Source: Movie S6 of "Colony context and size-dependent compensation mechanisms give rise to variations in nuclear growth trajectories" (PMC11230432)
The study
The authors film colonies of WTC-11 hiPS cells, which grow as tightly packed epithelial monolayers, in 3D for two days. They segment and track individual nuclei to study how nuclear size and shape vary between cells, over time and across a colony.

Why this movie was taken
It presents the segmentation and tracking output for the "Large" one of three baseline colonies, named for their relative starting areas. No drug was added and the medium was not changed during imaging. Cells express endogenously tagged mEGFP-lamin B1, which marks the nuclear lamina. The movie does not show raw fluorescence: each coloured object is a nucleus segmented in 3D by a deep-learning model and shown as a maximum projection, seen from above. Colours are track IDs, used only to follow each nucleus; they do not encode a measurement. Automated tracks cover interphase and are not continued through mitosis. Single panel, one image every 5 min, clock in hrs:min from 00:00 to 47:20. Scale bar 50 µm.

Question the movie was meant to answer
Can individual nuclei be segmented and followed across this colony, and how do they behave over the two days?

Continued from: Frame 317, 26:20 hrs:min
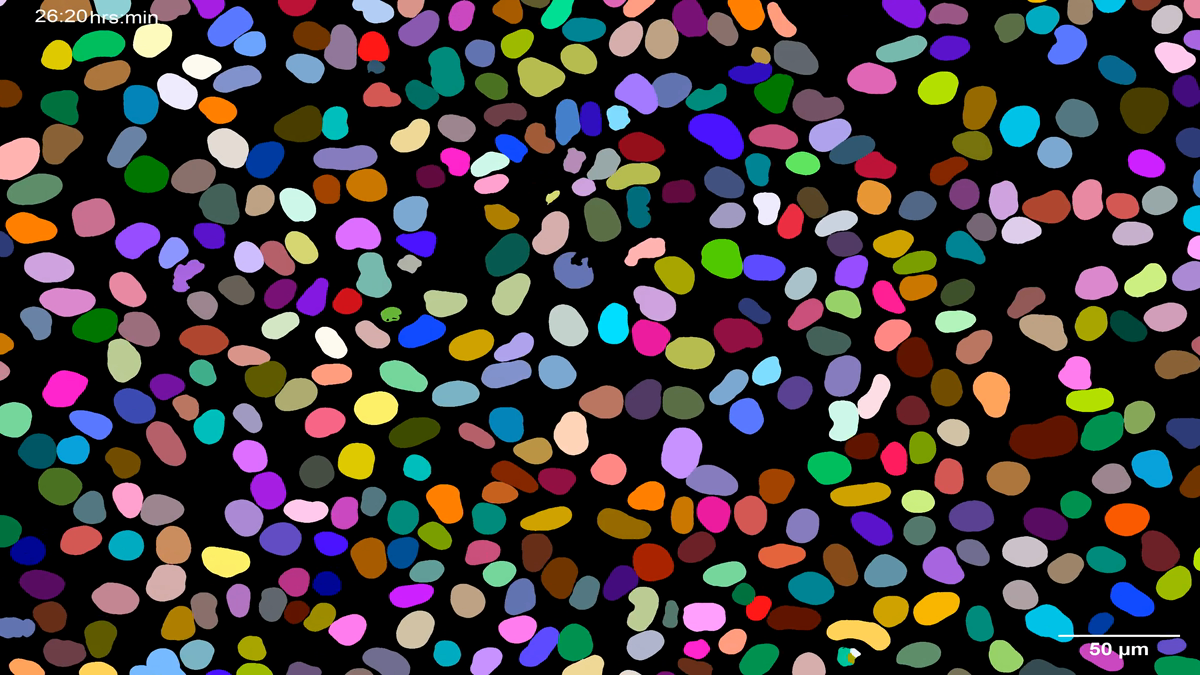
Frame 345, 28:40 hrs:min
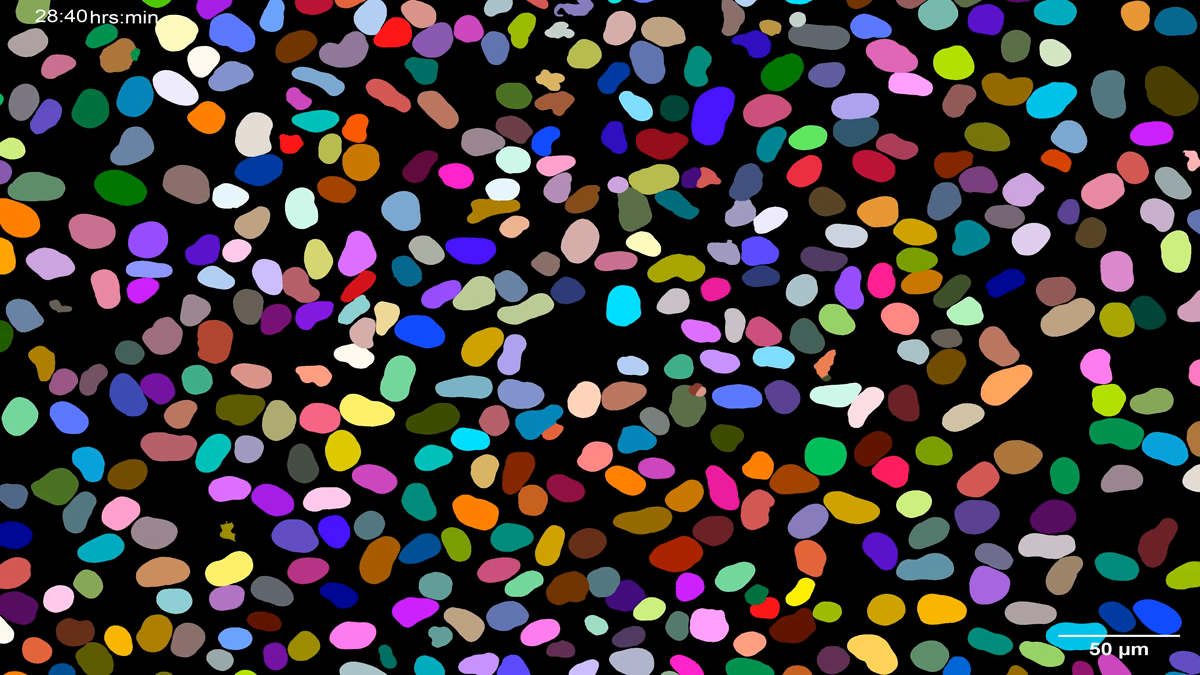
A burst of divisions is turning over the centre of the sheet, opening transient gaps that daughters soon refill. The ragged nucleus left at 26:20 is gone by 26:45, and two small nuclei sit side by side there at 27:05. These probable sisters clearly enlarge by 27:30, fitting lamina reassembly and resumed import. Several large neighbours vanish between 27:05 and 27:30, including one that first became notched, leaving an unlabelled space roughly 50 µm long. Fragments appear there at 28:15 and small nuclei by 28:40, favouring mitosis over cell loss. A large nucleus left of this area is replaced by a touching pair at 27:55; the probable daughters are about 20 µm apart at 28:40.

The very large right-interior nucleus, about five times its newborn projected area, disappears after 28:00. Paired lamin images show its lamina dispersed around a clear zone, so this cell enters mitosis after about 28 h, 11 h later than its sister. It had been about 30 µm long since 25:40, too long before breakdown for its elongation to be simply a step into mitosis.

Right-side nuclei keep moving outward, typically by 4-10 µm, while many far-left nuclei nearly stop, so stretching has slowed and is uneven again.

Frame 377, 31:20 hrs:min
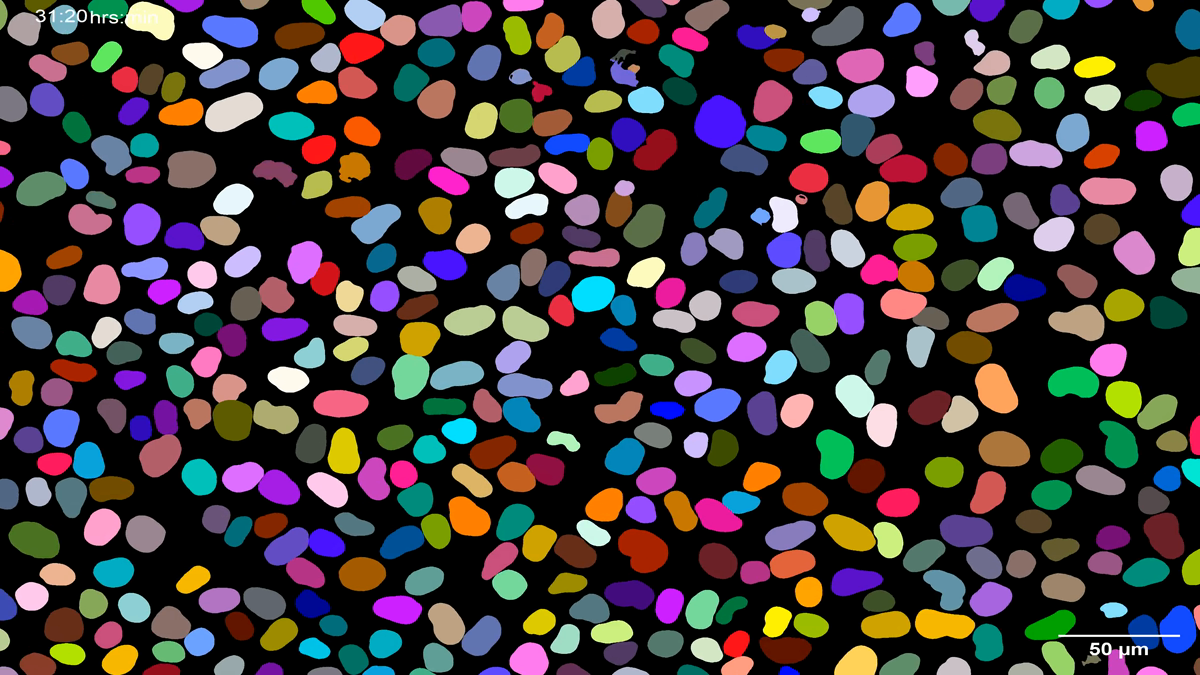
Division is now adding nuclei to the left-centre of the sheet faster than spreading makes room. The space opened by the earlier burst already holds small nuclei by 29:05, confirming it as mitotic rather than lost cells. Outward movement has slowed: most right-side nuclei shift 8 µm or less and most far-left ones barely move, so stretching has probably eased.

Several cells follow the same sequence. One large nucleus, whole at 28:40, is reduced to fragments by 29:05, absent at 29:35 and replaced by two small nuclei at 30:00. These probable sisters move from about 17 to 32 µm apart while enlarging. At least four others pass from whole nucleus to small pair within about 80 minutes, suggesting that lamina breakdown and reassembly keep similar timing even though their onset differs between cells.

The very large right-interior cell completes division too: about 75 min after its lamina broke down, two daughters appear near its site at 29:15, roughly 33 µm apart, and both smooth and grow. Unlike three other very large nuclei, it survived mitosis. Two more large neighbours vanish by 30:25. Two small nuclei, one still ragged, appear there by 31:20, though their parentage is uncertain. In the upper left, two nuclei have just turned ragged, probably entering mitosis.

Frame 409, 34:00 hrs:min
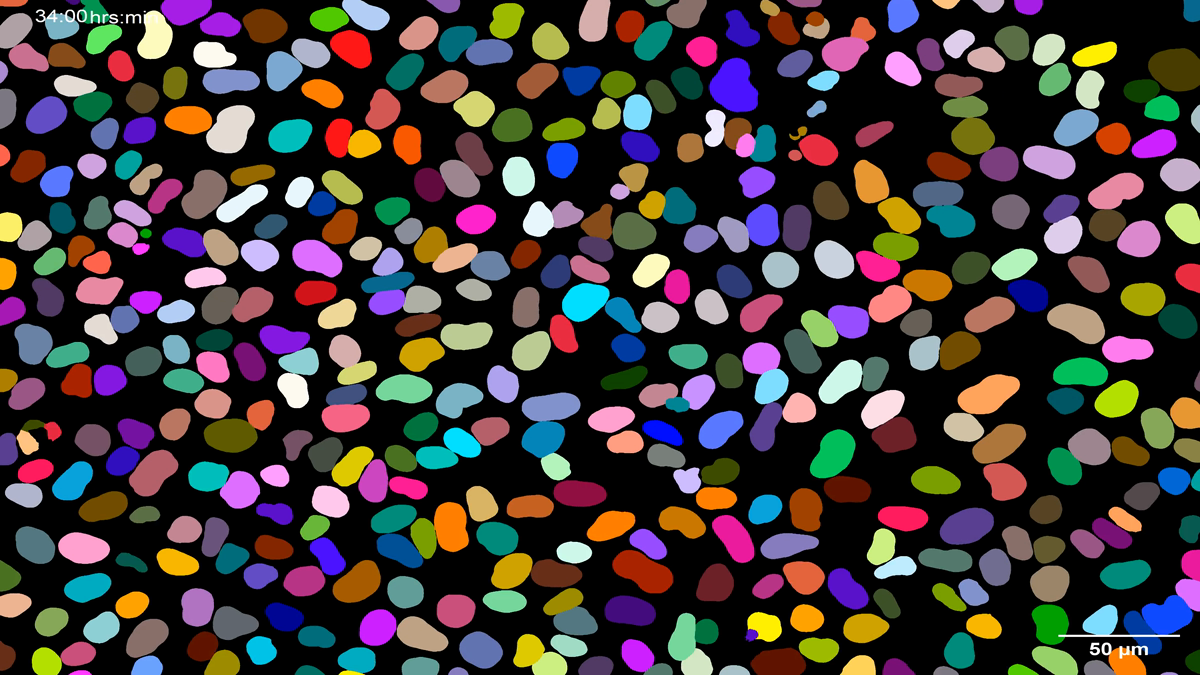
Division continues with little net spreading, so cells are being added to a sheet that has largely stopped stretching outward. Most right-side nuclei shift less than about 8 µm, and movements on the left are small and differ in direction.

Near the centre, one nucleus is whole at 31:20, gone at 31:45 and replaced by two small nuclei at 32:15. These probable sisters enlarge over the next hour, fitting resumed import, and move from about 16 to 24 µm apart. A small, bent nucleus nearby fills out into an oval, probably also recovering after division. Others are starting: one nucleus turns ragged at 32:40, fragments by 33:05 and is gone at 33:35, while another lower down vanishes by 33:35. Both have probably entered mitosis, without clear daughters yet.

The wide gap in the upper right mixes division with death. Paired lamin images show two nuclei there dispersing around clear zones at 33:50, as in mitosis, but beside them lamin has collapsed into bright pieces that scatter by 34:00 among bright-field debris, so at least one neighbour has died. The gap is therefore partly real cell loss. The very large central nucleus remains whole.

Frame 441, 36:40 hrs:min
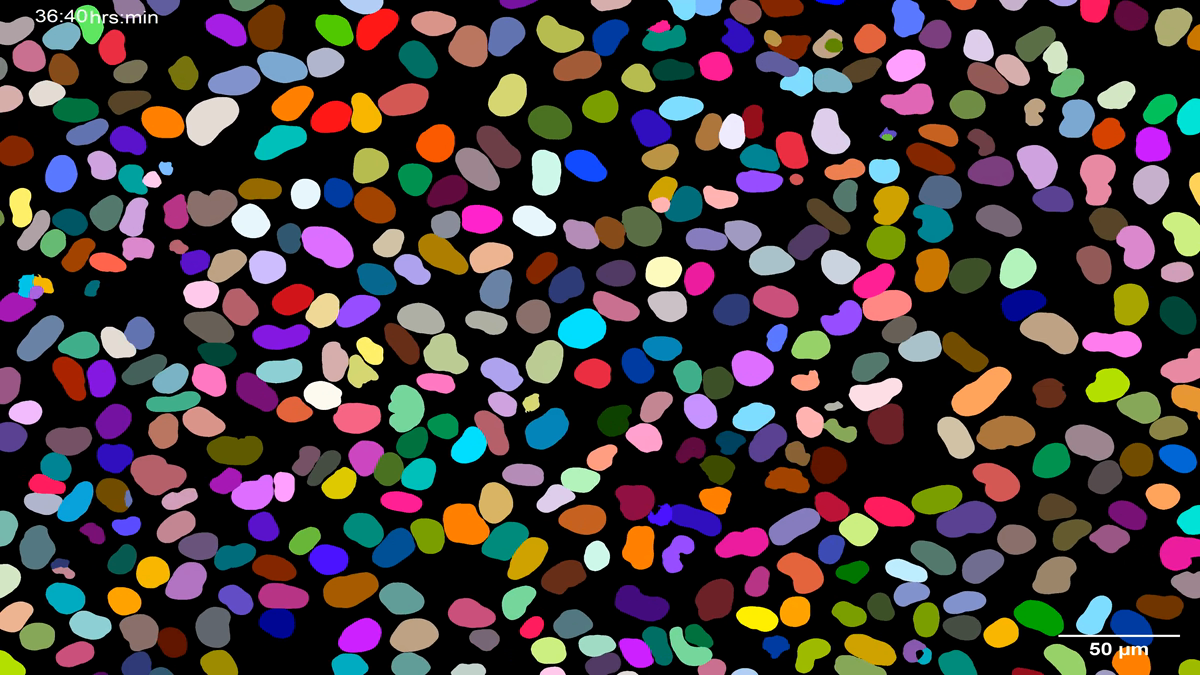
Outward spreading has stalled while division continues to add cells. Many right-side nuclei hold position or drift up to about 11 µm inward, and only some upper-left ones move outward by 8-11 µm, so net tension is probably low.

The upper-right gap is refilling, with new nuclei appearing beside scattered bright-field debris, so surviving cells and daughters are closing over the place where others died. One small nucleus there is ragged at 34:55 and smooths and enlarges by 36:15. A large nucleus nearby turns ragged by 34:55, and by 36:15 two small probable daughters lie near its site, about 20 µm apart.

More cells are entering division, not all successfully. A very large, lobed nucleus near the top, whose interphase has lasted almost 35 h since birth, is gone after 35:30. Its lamin disperses as in mitosis, but bright-field blebbing begins at 36:10 and no daughters follow, so it probably died in mitosis. Two large neighbours right of centre vanish by 35:45 and 36:15, and small, ragged nuclei there at 36:40 probably have re-forming lamina, though their parentage is uncertain. The very large central nucleus stays whole.

Two bodies about 5-8 µm wide persist in the upper right interior without enlarging like newborn nuclei. They may be micronuclei, but with deaths so close by, remnants of dead cells are more likely.

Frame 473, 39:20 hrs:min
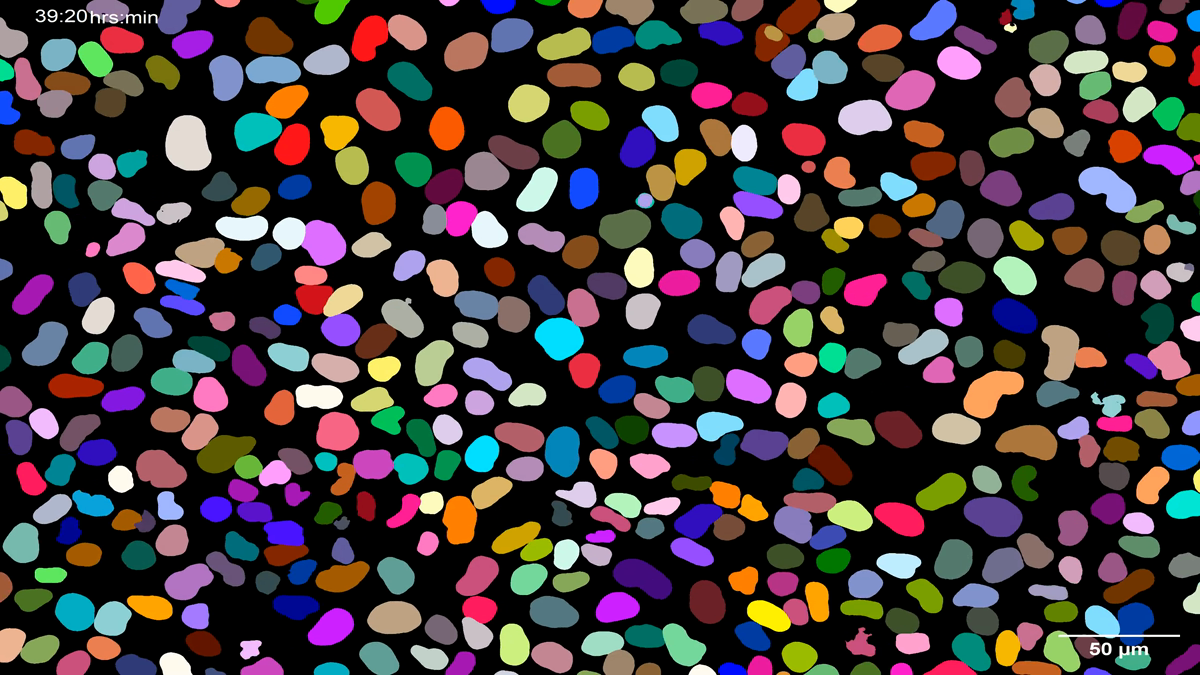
Divisions are turning over much of the right interior while the sheet makes no net outward movement, so cells keep being added to a colony that is no longer stretching. Nuclei there shift less than about 10 µm, some inward and some outward, and on average nuclei across the sheet now move very slightly closer together.

Several cells pass through mitosis. One large nucleus turns ragged at 37:05, and by 37:35 two small ones lie near its site. These probable sisters separate from about 17 to 31 µm as they enlarge, fitting lamina reassembly and resumed import. A bar-like nucleus nearby is gone at 37:35, replaced by fragments at 38:00 and a small pair at 38:25. Some may descend from cells that divided there around 20-26 h, as the typical tracked interphase here, about 16 h, fits that interval, but their lineages are not traced.

Death removes cells as well. One large right-interior nucleus reduced to fragments between 38:55 and 39:20 first wrinkles, then condenses into a bright mass under bright-field blebs, which fits apoptosis rather than mitosis.

Below and left of centre, large nuclei have given way to gaps and many small nuclei, suggesting another local cluster. The very large central nucleus stays whole. Of the two small persistent bodies, one is lost after 38:55, perhaps cleared debris; the other remains small.

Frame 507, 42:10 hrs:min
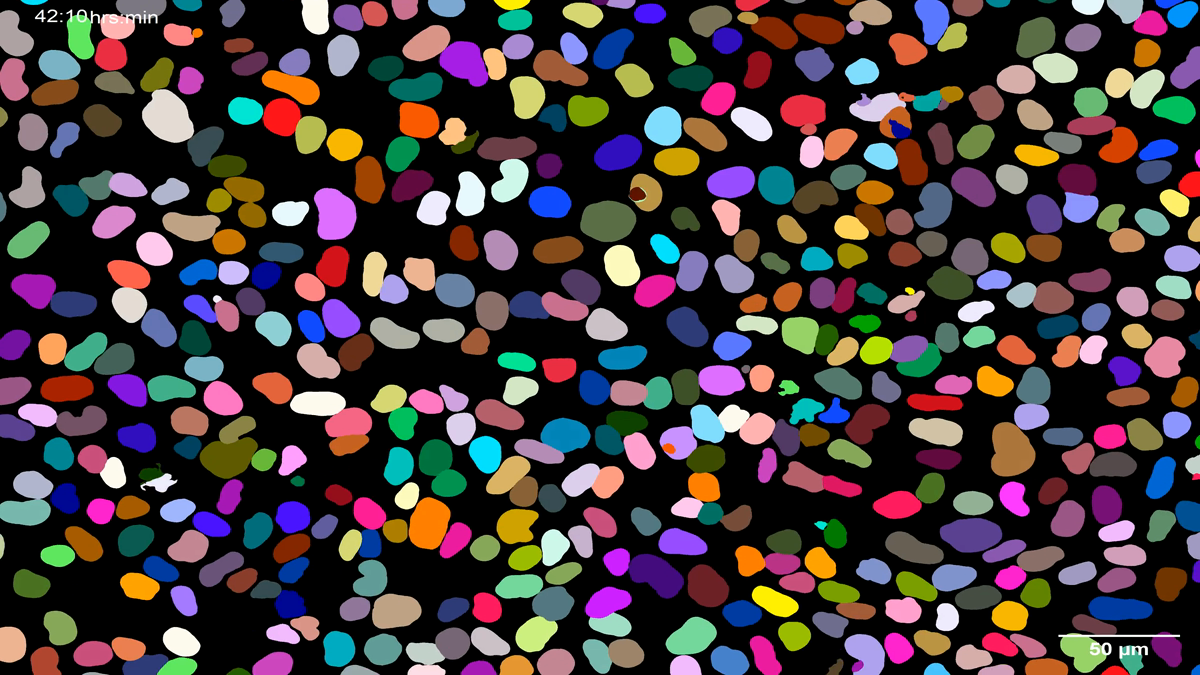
Division continues to turn over the sheet, which has begun to draw in slightly. Most right-side nuclei drift inward, typically by about 5 µm and some by up to about 13 µm, while left-side movements are small and differ in direction.

In the upper left, one large nucleus becomes lobed at 40:15, is gone at 40:45 and gives way to two small nuclei by 41:15. These probable sisters move from about 14 to 23 µm apart and enlarge, fitting lamina reassembly and resumed import. A bar-like nucleus nearby is whole at 40:45, gone at 41:15, followed by fragments at 41:40 and a small pair at 42:10. A third vanishes by 41:40; two small, ragged bodies lie at its site at 42:10, probably daughters still rebuilding their lamina.

Not every loss there is a division. A nucleus near the upper edge, whole at 41:45, is replaced by 42:10 by a bright lamin clump under a swollen, bright-field-bright body, so that cell has probably died. One very large central nucleus, tracked for more than 29 h since birth, disappears after 41:40; its lamin disperses around a clear zone, fitting mitosis. Another very large central nucleus stays whole. The remaining small body in the upper right interior still has not enlarged, making a newborn nucleus unlikely.

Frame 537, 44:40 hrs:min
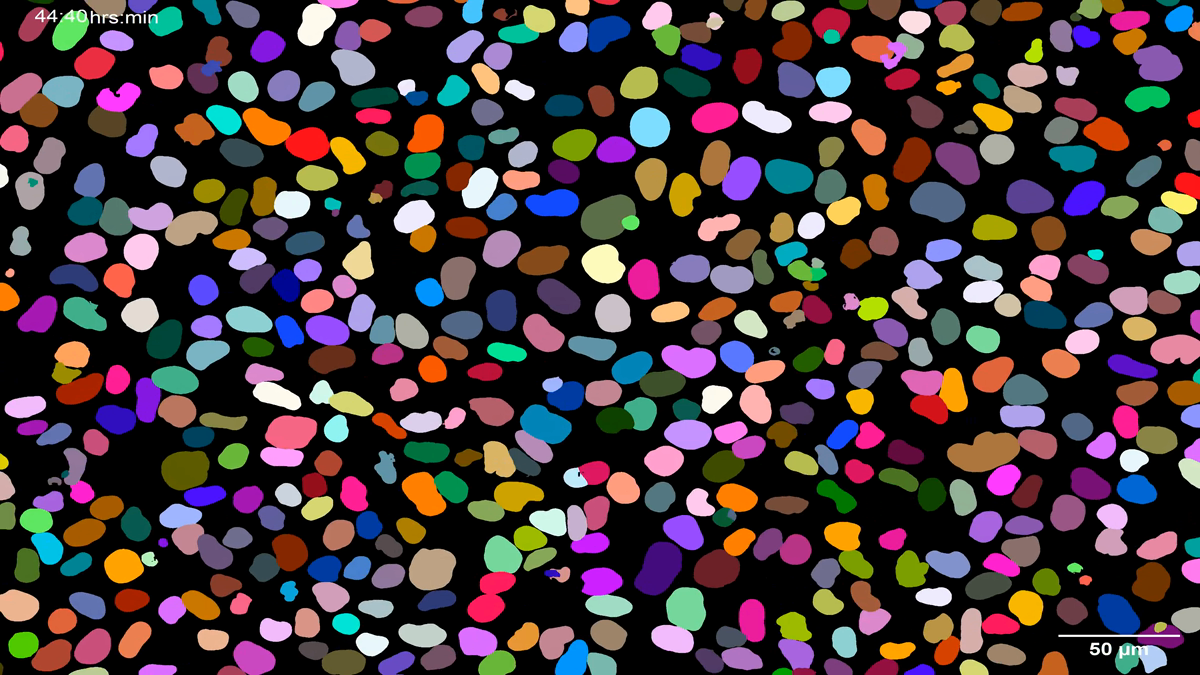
Division is adding cells through the left interior while the sheet closes up: nuclei converge enough to reduce area by nearly 2% per hour, mostly along one axis, and the typical nucleus covers less area and stands taller, 6.1 µm against 5.6 µm at 42:10. The crowding anticipated at the start is now under way, probably because daughters are added without further outward stretching.

One nucleus there is smooth at 43:00 and gone at 43:25, and two small ragged ones flank its site at 43:50. These probable sisters are smooth by 44:15, fitting rapid lamina reassembly, and sit about 15 µm apart at 44:40. A larger neighbour notched at 43:00 has also gone by 43:25, probably into mitosis, and two more nearby vanish by 44:15. The ragged bodies read as daughters at 42:10 disappear by 42:35, before a clear pair appears at 43:00, so they were more likely lamina remnants. That pair separates from about 21 to 32 µm.

Death is also more evident. In the upper right, several nuclei break into bright lamin clumps amid bright-field blebs from 42:35, so ragged bodies at 44:40 include dying nuclei as well as re-forming daughters. The large central cell that entered mitosis at about 41:45 has two re-forming nuclei by 42:40, so it divided.

The other very large central nucleus remains whole, and one in the lower right has reached about 30 µm long.

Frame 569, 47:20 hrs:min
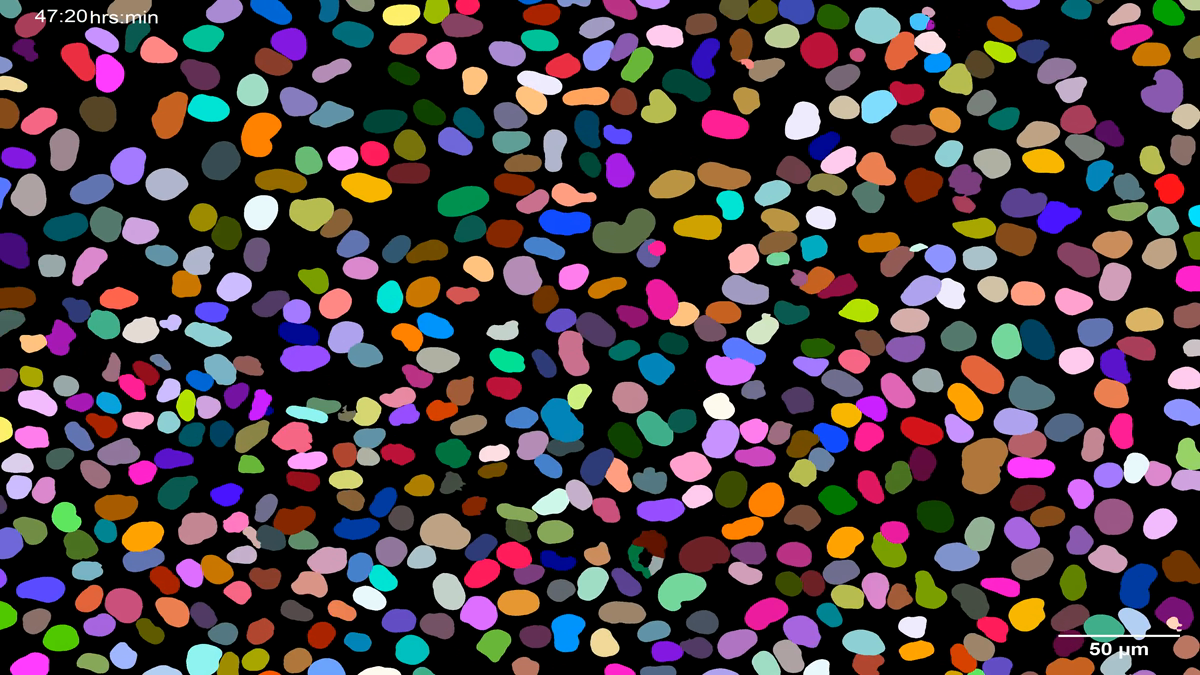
Division keeps adding cells to a sheet that is now compacting. Far-left nuclei move inward by about 8-10 µm, right-side ones move little on average, and nuclei converge by about 2.5% of area per hour. The typical nucleus shrinks further in projection and rises to 6.4 µm, the reverse of the thinning that accompanied spreading, so cells are being packed into taller shapes.

Near the centre, one nucleus is whole at 44:40, gone at 45:05 and replaced by two small ones at 45:35. These probable sisters enlarge and separate from about 12 to 18 µm. A larger neighbour vanishes between 46:00 and 46:25; two small bodies flank its site at 46:55, and the ragged one smooths by 47:20, fitting lamina reassembly. A gap left by other vanished nuclei also gains small ones. Lower down, a large nucleus has just broken into fragments after about 32 h of interphase; its dispersed lamin, without condensed clumps, fits mitosis.

The very large central nucleus stays whole. The small body at its edge is a bright lamin shell within a refractile, blebbed remnant in bright field, and it moves across this nucleus after resting on a neighbour, so it is probably a dead cell's remains lying on the sheet and not a micronucleus. The long lower-right nucleus is still about 29 µm long without dividing; it has turned rather than shortened.

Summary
HiPS cells form a cohesive epithelial sheet that first spreads and thins, then packs and thickens, while each cell runs its own division cycle. In the first 6 h, free margins advance by roughly 45-65 µm and central nuclear density falls by about a quarter, so spreading outpaces division. Stretching then continues more slowly and unevenly to about 29 h, as the typical nucleus thins from 7.0 to about 4.8 µm in the paired height map. Outward movement stalls by about 34 h. From about 36 h nuclei converge, reaching 2-3% of area per hour at the end, nuclear height recovers to 6.4 µm, and many small nuclei are tightly packed, especially in the lower left. The outer margins are out of view, so behaviour beyond the field is unknown.

At division a nucleus often becomes lobed or ragged, disappears, and is replaced within roughly an hour by two small neighbours. This fits lamina disassembly and reassembly around daughter chromosomes. Newborn nuclei gain about 40% in projected area in their first hour, fitting renewed import, then grow slowly. Complete tracked interphases last a median of about 16 h. Some cells die instead, their lamina collapsing into fragments that this movie alone cannot tell from mitosis.

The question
The movie answers largely yes. Nearly 400 to more than 550 nuclei are resolved per frame, and about 480 can be followed from a newborn-sized start to a large end. Their behaviour is clear: unsynchronised growth, repeated division (for example 18:15-20:20 and 43:00-44:40), and outward movement that stalls and then reverses into compaction. Nuclear shape is variable, but size, lobing or a dividing neighbour does not reliably predict when a nucleus divides.

Accuracy is less certain where tracks end. They stop at mitosis, so sister pairs are inferred from position and timing, and only the paired lamin and bright-field images separate division from death (for example 15:20, 34:00 and 39:20). Dead-cell remnants are segmented as small nuclei with changing IDs. Projected area mixes growth with flattening, and the picture is squeezed by about 18% vertically, which distorts length and orientation.

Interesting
1. Sister cells can differ widely. The facing newborn pair at 00:00 reaches mitosis at about 17 h and 28 h, the slower one after its nucleus grows about fivefold in projected area. Confidence is high for the timing of this pair and low for cause; DNA content and a cell-cycle reporter would test for arrest or a second round of replication.

2. Very large nuclei often fail at mitosis. Of six that enter it with paired images examined, four (lost after 16:40, 17:20, 19:50 and 35:30) disperse their lamina and then bleb without surviving daughters, while those lost after 28:00 and 41:40 divide. Human pluripotent cells undergo apoptosis rapidly after stalled or highly aberrant mitosis (PMC6411485), so excess DNA or spindle errors could explain this, but that is a guess. Confidence is moderate; chromosome imaging would test it. One very large central nucleus, born at about 14:00, remains in interphase after 33 h.

3. Divisions look locally clustered, around 20:55-22:00 and 37:05-39:20 in the right interior and 26:45-28:40 near the centre, but track ends fall close together in space and time only about 7% more often than with shuffled times, and some are deaths. Confidence in true local synchrony is low; lineage tracing would help.

